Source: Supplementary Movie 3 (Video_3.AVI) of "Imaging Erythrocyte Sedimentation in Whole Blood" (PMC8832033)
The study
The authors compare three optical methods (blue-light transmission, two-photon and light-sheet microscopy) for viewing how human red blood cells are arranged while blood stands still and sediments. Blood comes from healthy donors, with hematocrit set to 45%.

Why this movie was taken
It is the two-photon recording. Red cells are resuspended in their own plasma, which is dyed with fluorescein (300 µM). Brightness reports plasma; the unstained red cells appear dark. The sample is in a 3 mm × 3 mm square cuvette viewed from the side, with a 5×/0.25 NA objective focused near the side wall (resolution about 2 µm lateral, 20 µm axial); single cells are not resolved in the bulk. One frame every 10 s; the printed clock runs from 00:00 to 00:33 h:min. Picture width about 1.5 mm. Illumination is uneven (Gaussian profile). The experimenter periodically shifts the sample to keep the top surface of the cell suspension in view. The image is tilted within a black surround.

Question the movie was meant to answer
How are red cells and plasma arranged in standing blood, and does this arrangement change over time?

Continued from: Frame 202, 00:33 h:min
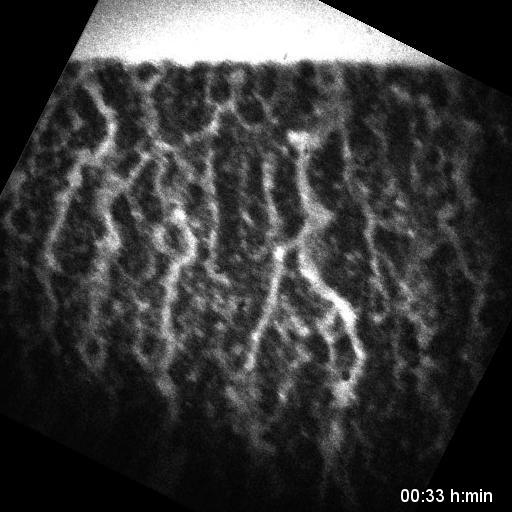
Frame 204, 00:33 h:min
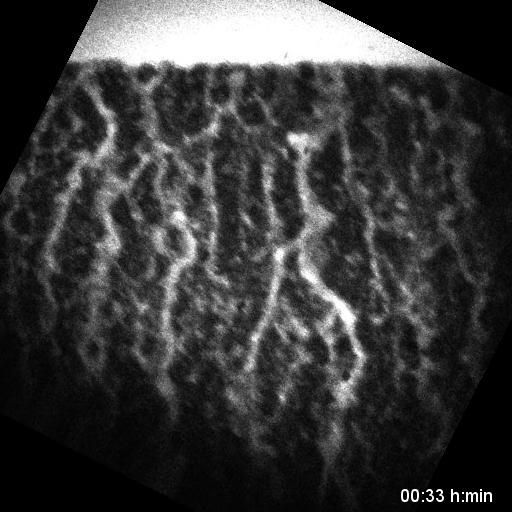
The red-cell network and its plasma channels do not visibly reorganise over these last twenty or so seconds. The front and the stem's swollen head creep down by only a few micrometres, about what the previous pace predicts and barely above the resolution limit, so sedimentation has probably not stopped. The stem's fork, the loop around the ringed aggregate and the left-hand tracts keep their connections. The small dark clump keeps its fixed place in the lower end of the loop, as expected if it is stuck to the wall.

This persistence fits a network whose aggregates now support one another while plasma seeps slowly through established conduits, although flow is not visible. The movie therefore ends with a dense but still segregated suspension: red-cell aggregates separated by branching plasma channels, still draining rather than clearly at their final packing.

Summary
Red cells clump and exclude the dyed plasma, forming a weak network denser than plasma. As it sinks under its own weight, plasma must escape upward. In other work, fibrinogen joins rouleaux into a gel-like structure at 45% hematocrit (PMC5554189), and such a gel can collapse after a delay of minutes once channels form (PMC8067274); the movie does not test which proteins act.

At 00:00 the network is already clumped, with irregular plasma gaps and a lumpy front. At first the centre compacts against a supporting layer while the flanks slide down. From about 00:03 that support fails: by 00:05–00:06 clumps 750–900 µm down sink about twice as fast as the front, stretching the network and opening wide channels. The front, falling at roughly 115–165 µm per minute until then, speeds up to nearly 290 by 00:08. It then slows to about 150–170 by 00:10, 100 by 00:13, 40 by 00:20 and 16–20 after 00:24. At 00:10 small clumps rise or lag in a channel, the best sign of upward flow. Near 00:14 the whole visible layer slips about 27 µm in ten seconds. From about 00:16 long, branching channels persist, while the visible upper millimetre sinks almost as a block; most compaction probably occurs deeper. The front also flattens. Settling has not clearly stopped by 00:33.

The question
Red cells are not evenly suspended: they form aggregates joined into a network, separated by plasma. This arrangement changes from irregular clumps and pockets (00:00), through unstable wide channels (00:06) and plasma pools strung with small clumps (00:10), to narrow, steep, branching channels (00:20) that keep nearly the same plan at 00:33.

The movie answers clearly that cells and plasma are segregated and that their arrangement changes, then stabilises. It answers only partly how: single cells, plasma flow and connections out of plane are not resolved, illumination limits density readings at depth, and sample shifts interrupt tracking. Wall-stuck clumps show that the wall holds some cells, so this view may not represent the bulk, although the paper's transmission movie also shows steep, near-vertical bright routes over a much wider field.

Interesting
1. The fast phase seems to start from below. Deep clumps outrun the front before the front reaches its top speed, so channels may open partly because the network is pulled apart. Fairly sure of the motion, less of the cause. Imaging the full column while tracking strain and local hematocrit, at several column heights, would test it.

2. Settling and drainage may be jerky. The network slips near 00:14 while a wall-stuck clump stays fixed and specks keep their usual fall, and a plasma pocket swells, extends upward and narrows between 00:24 and 00:29. Wall release or failing support could explain the slip, and a cleared clog the pulse. Sure of the slip, moderately sure of the pulse, which out-of-plane motion could mimic. Coated or wider cuvettes, and fast volumetric imaging with tracer beads, would test both.

3. Dark specks in the cleared plasma behave differently: some stay fixed, while others near 00:16 fall about three times faster than the front. They could be small red-cell aggregates, some ejected by outflow, or leukocytes or platelet clumps. Sure of the motion, unsure of identity. Cell-specific labels, leukocyte- and platelet-depleted blood, and coated cuvette walls would separate these.

